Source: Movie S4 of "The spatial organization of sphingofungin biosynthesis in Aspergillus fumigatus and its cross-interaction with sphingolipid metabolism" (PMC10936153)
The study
The authors tag enzymes of the sphingofungin pathway, a fungal toxin pathway, with fluorescent proteins and image them by spinning disc confocal microscopy in hyphae, to learn where each one sits in the cell. Sphingofungins inhibit serine palmitoyl transferase (SPT), the first enzyme of sphingolipid synthesis.

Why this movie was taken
It is part of the 4D (3D plus time) object analysis of live cells expressing SphH-GFP (green; a P450 monooxygenase of the pathway) and LcbA-DsRed (red; an SPT subunit used to label the endoplasmic reticulum and ER-derived vesicles). This is a computer rendering, not raw fluorescence: the solid objects are surfaces made from the red channel. Their colour is not a fluorophore but the share of each red object overlapped by green volume, from violet (0.000) to red (0.679). The box has axes labelled Time Index, Intensity Mean Ch=2 and Intensity Mean Ch=5, so object position may reflect plotted values rather than place in the cell. The thin lines are not explained. The printed clock runs from about 3 min to 2 h 51 min; culture at room temperature. Scale bar 10 µm.

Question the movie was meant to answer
How much do the green and red signals overlap in individual objects, and does this change with time?

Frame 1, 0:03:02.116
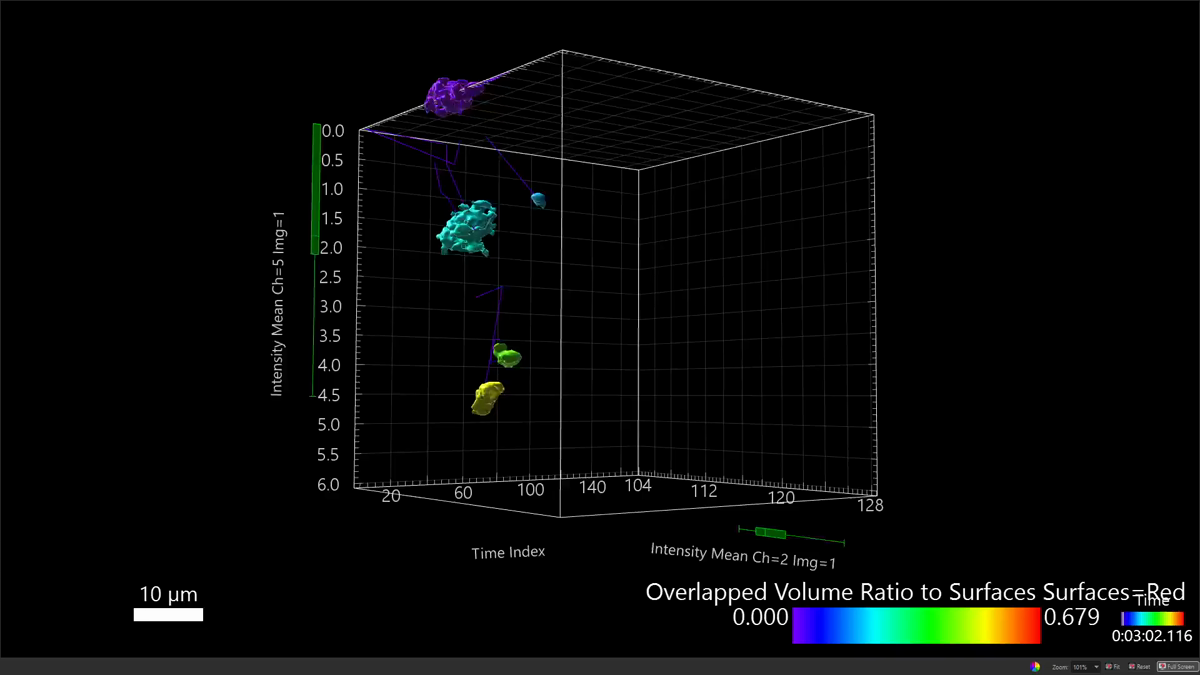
The hyphae carry the pathway for a toxin against an enzyme that they need themselves. SPT, at the ER, joins serine to palmitoyl-CoA to start sphingolipid synthesis, and sphingofungins block that step. LcbA-DsRed marks this SPT subunit in the ER and ER-derived vesicles. SphH is a P450, and fungal P450s are usually anchored in the ER membrane; in A. oryzae, for example, three sterol P450s sit there (PMC9899854). SphH would then be expected to share membrane with the toxin's target, unless it is sorted into particular domains or vesicles. The analysis asks how much of each LcbA compartment SphH occupies, and whether that share changes over hours.

At about 3 min, SphH is unevenly distributed among the five LcbA objects that can be told apart. One large, lobed object has almost no overlap; another large one and a tiny one have roughly a fifth of their volume overlapped, and two compact ones about 0.43 and 0.52. Mixed membranes, with SphH enriched in some compartments, would give this pattern, but so would weak SphH-GFP signal falling below the surface threshold. The raw recording of the same tagged pair shows both proteins on perinuclear rings, with SphH also in finer ER and LcbA in small vesicle-like bodies. Many of these objects are therefore probably perinuclear ER, and only the tiny one is a good candidate for a vesicle. Their spacing may reflect plotted intensity, so it cannot be read as cell anatomy.

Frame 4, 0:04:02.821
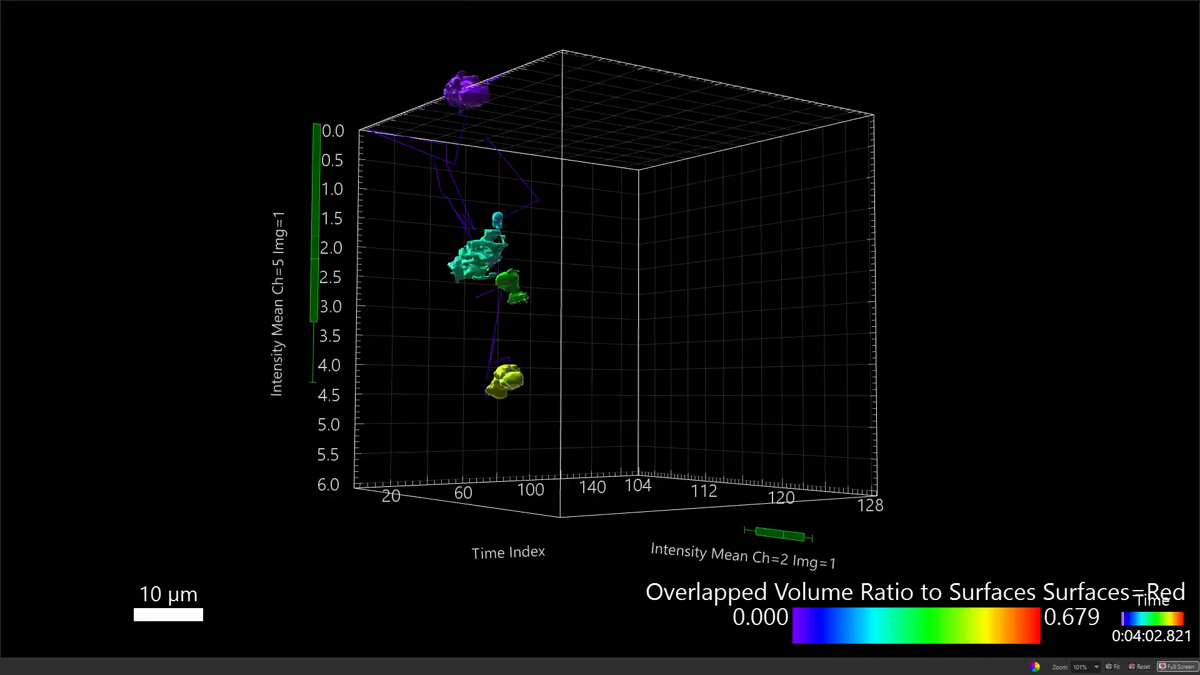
The LcbA membranes changed shape within a minute, while the ranking of their SphH share largely held. The near-zero compartment remains near zero and the large lobed one edges up to just over a quarter. The two richest compartments now overlap in the plot as one double body at about 0.5, so the poorer of them has probably gained a little, from 0.43, and the richer one held. A two-lobed compartment with about 0.37 comes out from beside the large one, where it was probably hidden, rather than being newly formed. SphH is probably held in particular membranes rather than mixing evenly through the ER on this timescale. A minute is short for new synthesis to alter their content, so ER remodelling is a likelier cause of the reshaping: the large object is more ragged. Threshold changes could also redraw these outlines.

The objects' height follows their overlap score, which strengthens the view that position is plotted intensity. The apparent convergence of compartments is therefore not evidence of contact or fusion. The line to the smallest object now bends through its former position, so the lines are probably tracks.

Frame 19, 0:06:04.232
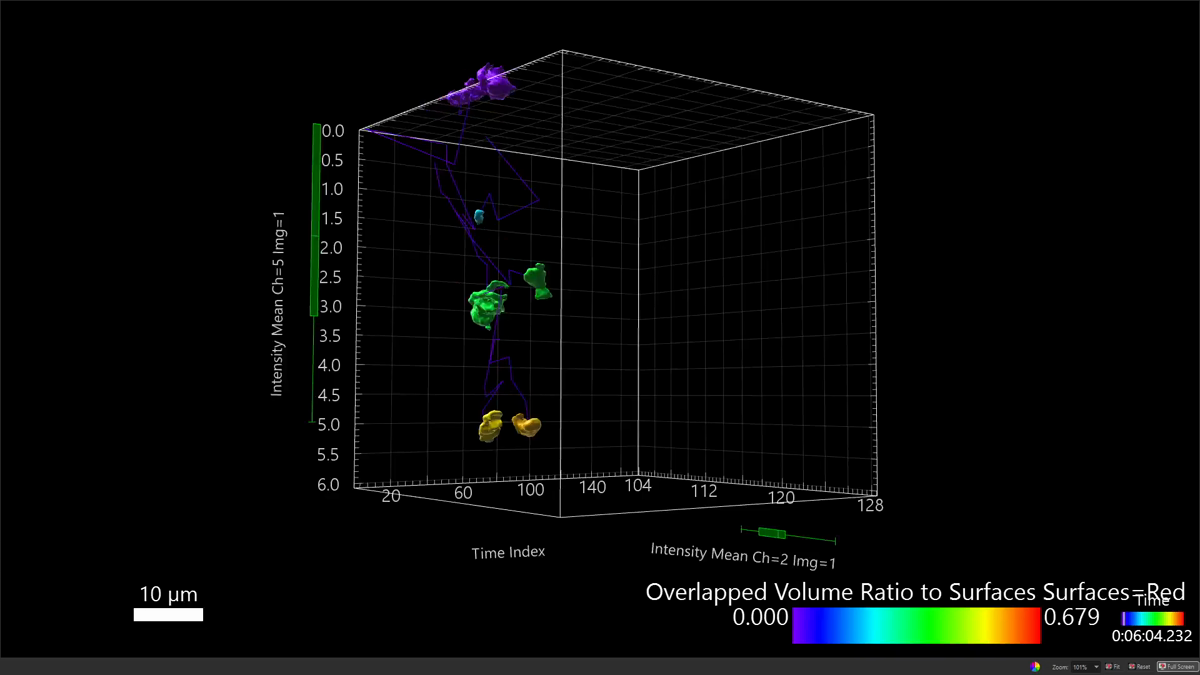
SphH comes to share more of several LcbA compartments, while the large upper membranes still have almost no overlap. The large lobed compartment rises from just over a quarter to about 0.34, mostly in the second minute, and the richest two reach roughly 0.55 and 0.57. The smallest dips to about 0.13 and recovers, and the two-lobed one stays near 0.35, so neither shows a net trend. SphH may be gathering in the membranes that rise, but the lobed compartment also halves in outline in the same minute as its share climbs. If it sheds or retracts SphH-poor ER, or its faint edges fall below threshold, its share rises without any SphH arriving.

The persistent zero overlap in some membranes argues against a general rise in SphH across the ER, and fits sorting into domains or a separate hyphal segment that expresses little SphH.

The two richest compartments separate again in the plot along their own tracks, so this is not fission.

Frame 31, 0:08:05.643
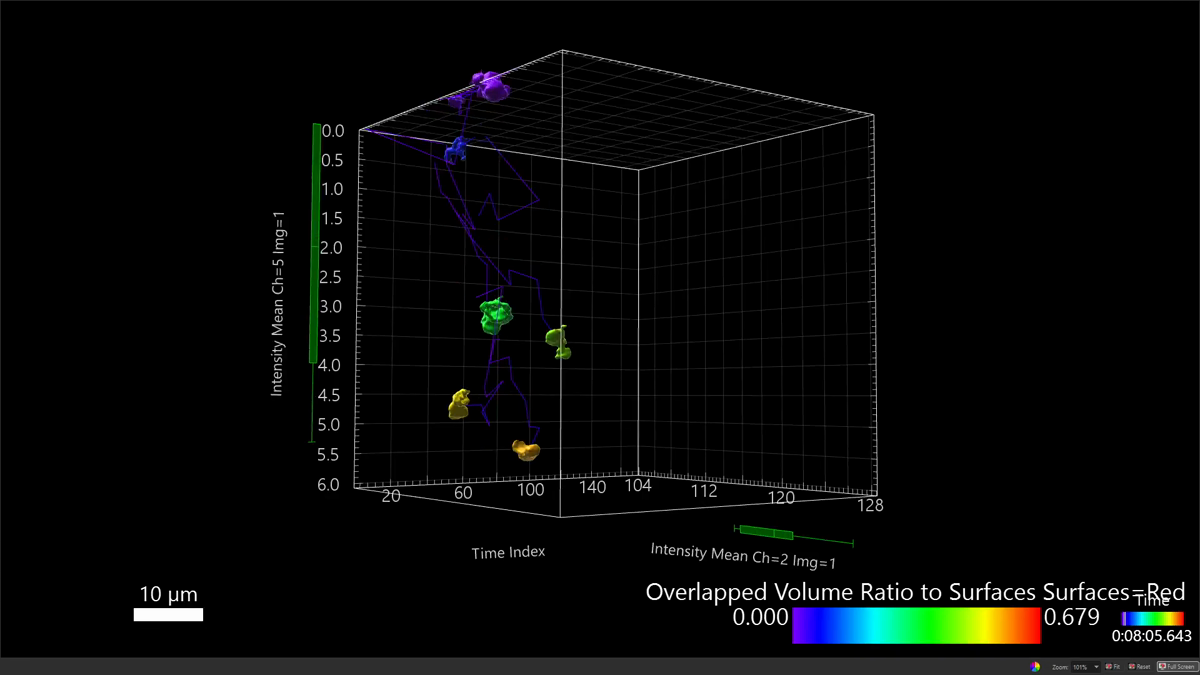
One LcbA compartment gains SphH share while its neighbours barely change, so SphH is probably changing locally and not rising throughout the ER. The two-lobed compartment climbs steadily from about 0.35 through 0.39 to 0.46 and shrinks slightly. SphH could be arriving there, or SphH-poor membrane could be leaving. The large lobed compartment loses its projection in the second minute but stays near 0.35, so trimming alone does not necessarily raise the share, which weakens that explanation for its earlier rise. The two richest compartments remain near 0.54 and 0.58 after a brief small dip, and the SphH-free ones stay near zero.

The smallest compartment disappears within the first minute, as a ragged one with under 0.1 overlap appears. No track clearly links them, so this is not evidence that one vesicle lost SphH. ER reorganisation could hide one compartment and expose the other, as could the detection threshold.

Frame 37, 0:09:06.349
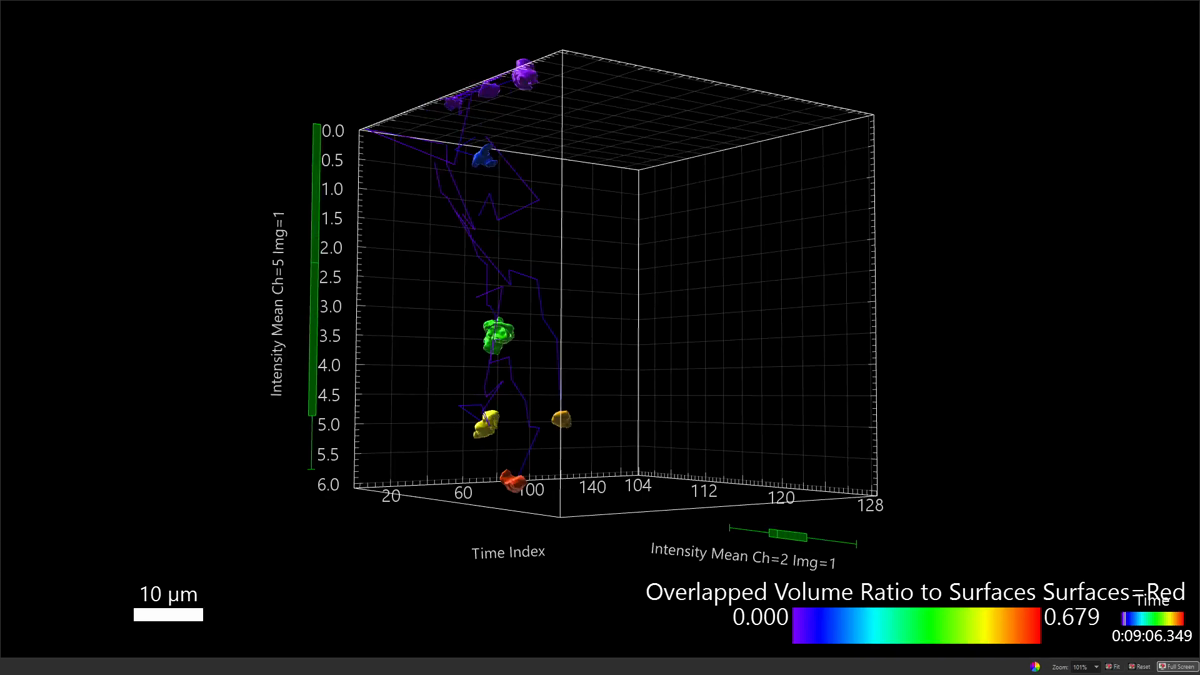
SphH share jumps in two of the already rich LcbA compartments, while poor ones stay poor, so the difference between membranes is widening. The two-lobed compartment goes from about 0.46 to 0.58 in one minute, and the richest from about 0.58 to 0.66. The other rich compartment holds near 0.54, the large lobed one is near 0.37, and the ragged one near 0.1. A selective rise argues against a general increase in SphH or a shift in detection across the field.

The two-lobed compartment also shrinks to a single compact body. If the lost part carried little SphH, its share would rise without any SphH arriving; vesicle departure, ER retraction or dimming below threshold could each do this. The richest changes size much less, so SphH recruitment is more plausible there, though unproven.

At least three LcbA compartments lack SphH. Some of them probably overlapped in the plot before, so their separation is not fission.

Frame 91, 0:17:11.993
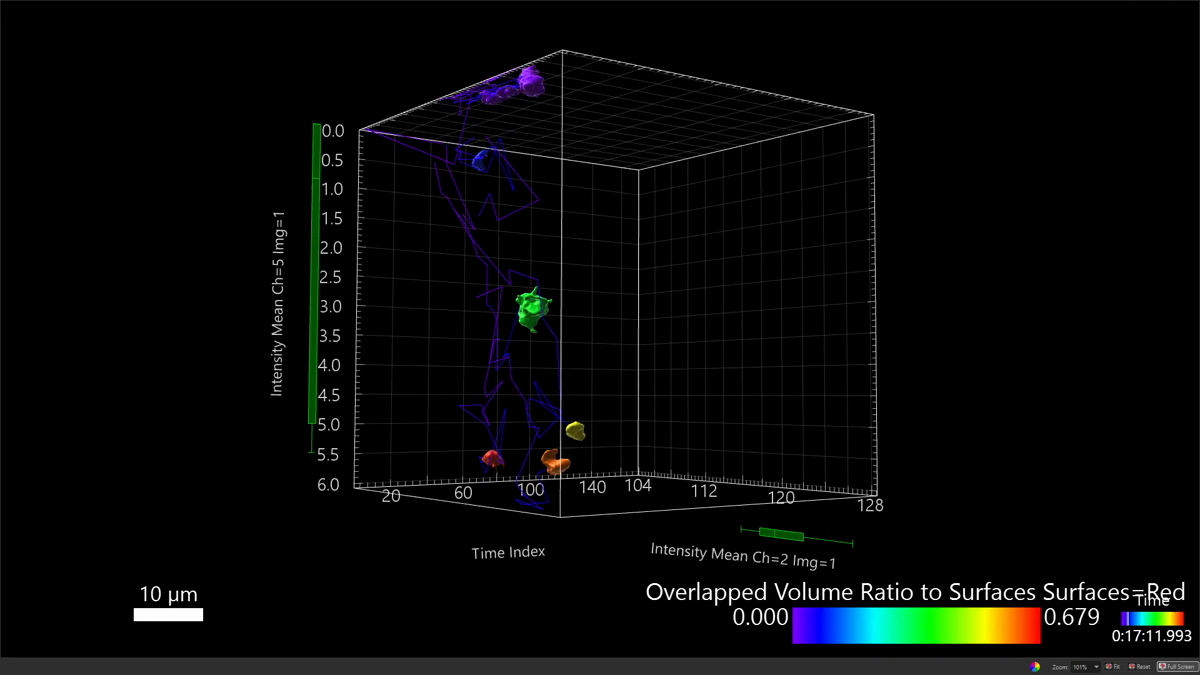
The difference between SphH-rich and SphH-poor LcbA membranes persists over eight minutes, while SphH share fluctuates within the rich ones. The richest compartment reaches about 0.68 at 14 to 15 min, the highest overlap so far and the top of the scale, then falls back to about 0.62. The lasting gain is in another compact compartment: it rises from about 0.54 to over 0.6 in the first minute without shrinking, and ends near 0.63 as a smaller body. SphH recruitment plausibly explains its first step.

The large lobed compartment rises from about 0.37 to 0.44, holds that for several minutes, then drops to 0.35 within one minute as its outline roughly doubles. Sudden addition or renewed detection of SphH-poor membrane would do this, with no need for SphH to leave. The formerly two-lobed compartment swings between about 0.5 and 0.58, losing share as it regains its second lobe, which also fits dilution. It ends compact at about 0.54, a little below its 9-minute value, so shape does not set the share exactly. The poor compartment fluctuates around 0.05 to 0.1 and the SphH-free ones stay near zero, again arguing against a general rise.

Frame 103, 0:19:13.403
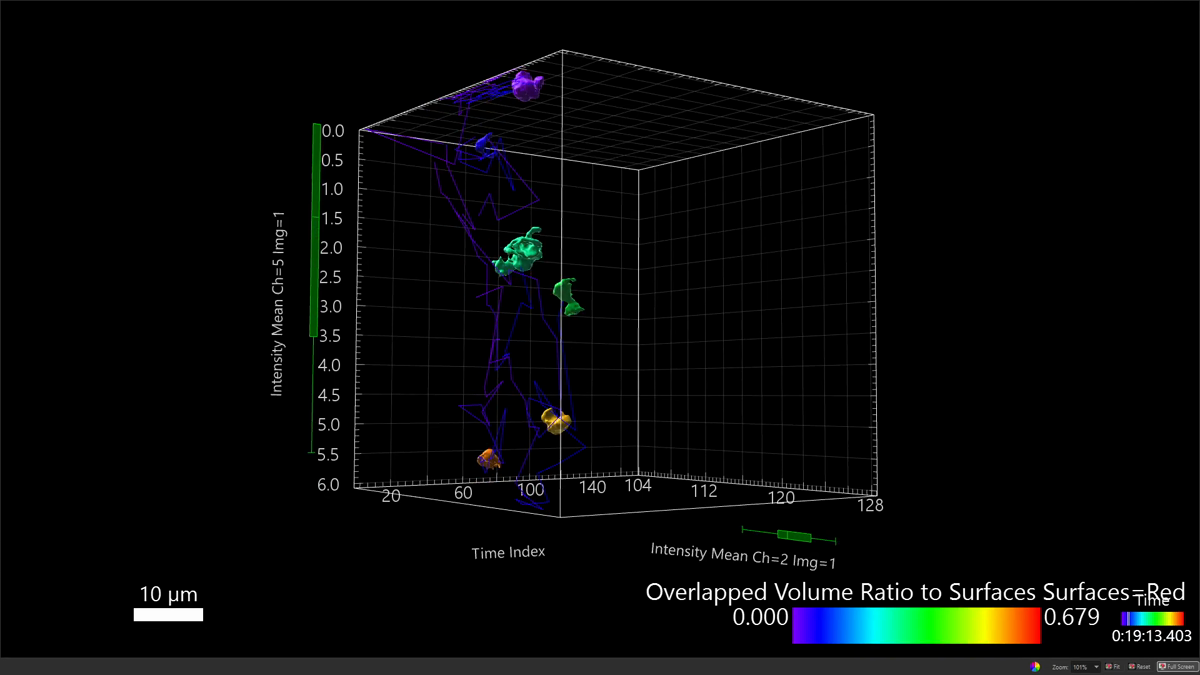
SphH loses share in every LcbA compartment that held much of it, mainly in the first minute. The formerly two-lobed compartment falls most, from about 0.54 to 0.38 and then 0.33, and the large lobed one from about 0.36 to 0.28. The two richest slip to about 0.57 and 0.6 yet keep their lead.

The two largest relative drops accompany spreading: the large compartment becomes ragged with a new projection, and the other regains a second lobe. This again supports dilution by SphH-poor ER, probably through membrane extension or joining of neighbouring ER. The compact richest compartment barely changes size, so dilution explains its small decline less well. Because the falls coincide, fading SphH-GFP or a focus shift could contribute, and enzyme turnover is not required.

The poor compartment remains near 0.05. Only one clear SphH-free object remains, but whether the smaller ones joined it, overlap it in the plot or fell below threshold cannot be told. The widening difference I noted at nine minutes was not a lasting trend.

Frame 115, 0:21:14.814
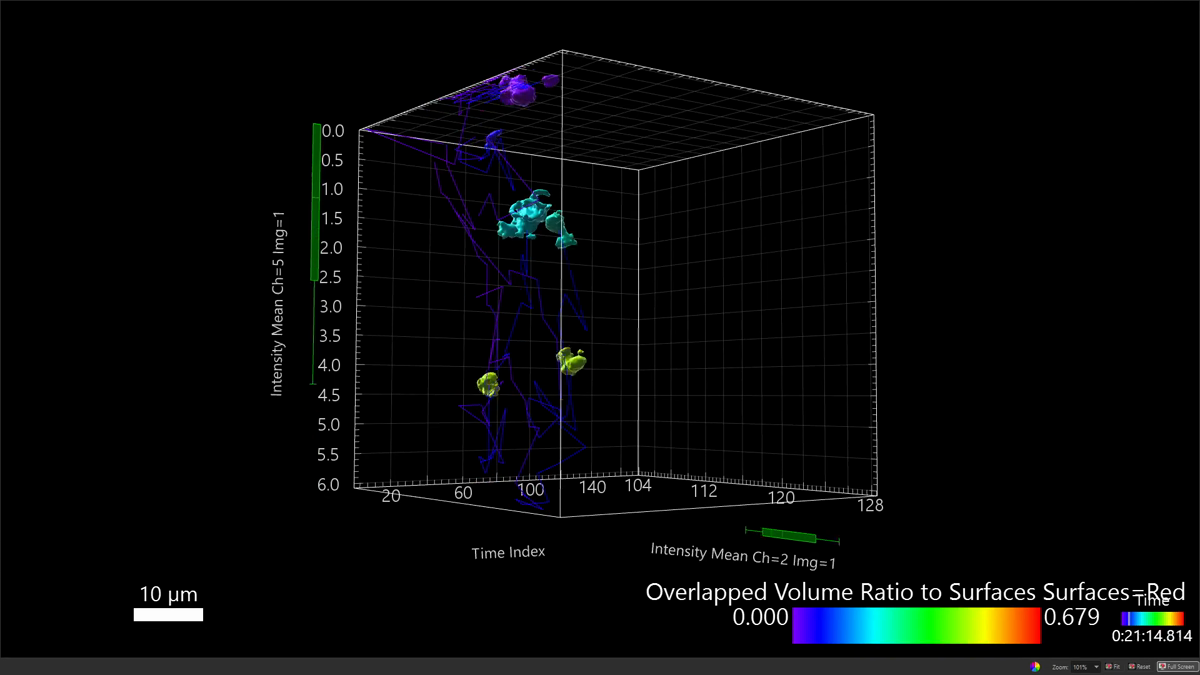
SphH overlap falls again in all four LcbA compartments that held appreciable amounts, but not in step. The richest drops from about 0.6 to just over 0.5 in the first minute and then nearly holds; its near-equal slips to just under 0.5 mainly in the second.

The large lobed compartment and the two-lobed one first become compact and gain share, then spread again and fall to about a quarter. That reversal strengthens the case that SphH-poor ER repeatedly joins or extends from these compartments and dilutes SphH, and it weakens steady GFP fading as the sole cause. A focus or threshold fluctuation could still change outline and overlap together. The richest compartments fall with less spreading, so some SphH may leave them, or its signal may dip.

The poor compartment stays near or below 0.1. More than one SphH-free object is visible again, so the single one I noted at 19 minutes was not lasting consolidation. Shares are back near their three-minute range: SphH fluctuates within a preserved hierarchy.

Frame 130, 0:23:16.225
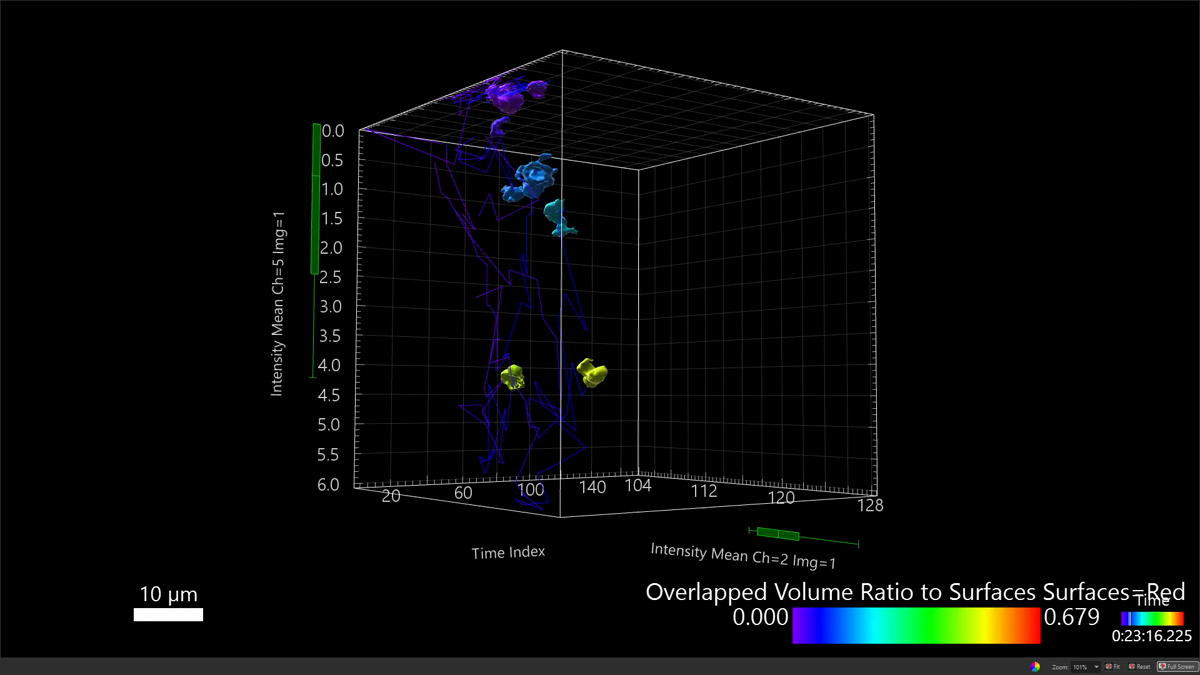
SphH loses ground in the large lobed LcbA compartment while the richest compartments hold theirs. Its share stays near 0.2 for a minute, then falls to about 0.13, below its three-minute value. The two-lobed compartment, nearly equal to it at 21 minutes, slips only to about 0.19, so the two now differ clearly.

My dilution idea does not fully fit. The large compartment first becomes compact without gaining share, and when its side lobe returns it is no bigger than at 21 minutes, yet SphH occupies less of it. SphH may be moving out, or SphH-poor ER may be replacing SphH-bearing membrane without net growth. GFP signal dipping below threshold would look the same.

The two richest compartments rise together from just under 0.5 to about 0.53 and fall back to about 0.5, a small fluctuation rather than lasting recruitment. That rebound argues against simple GFP fading. The poor compartment drifts to about 0.02, and the SphH-free ones remain near zero.

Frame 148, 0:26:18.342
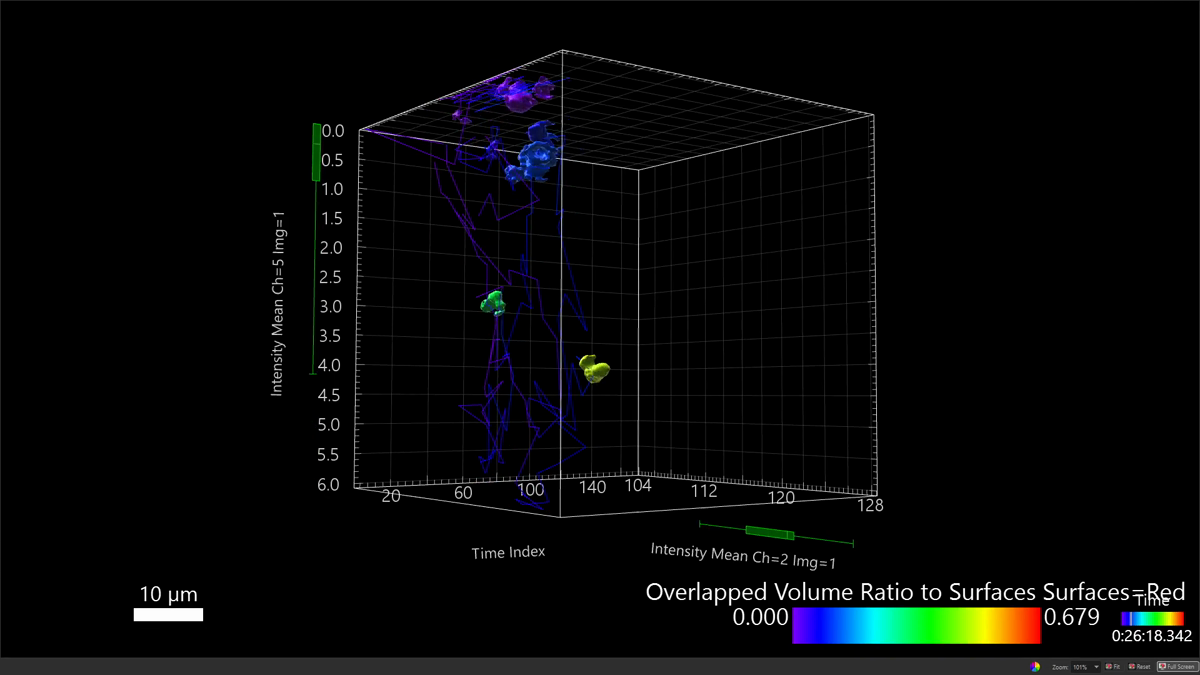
SphH loses its share in two LcbA compartments while one rich neighbour keeps it, so the loss is local. One of the two richest compartments falls from about 0.5 to 0.36 in the first minute, then slips to about 0.32 and levels off. The other stays near 0.5, which argues against GFP fading or a focus change across the field, though local defocus remains possible. The falling compartment stays compact and similar in size, so dilution by added ER explains it poorly. SphH may be leaving by vesicle traffic or lateral movement, being degraded, or being replaced by SphH-poor membrane.

The two-lobed compartment drops from just under 0.2 to about 0.1, mostly in the first minute, and the large lobed one drifts slightly lower. The two now overlap in the plot because their values match, so this is not evidence of ER fusion. The hierarchy I called preserved at 21 minutes is therefore only partly stable: very poor membranes stay poor, but intermediate ones can lose their rank.

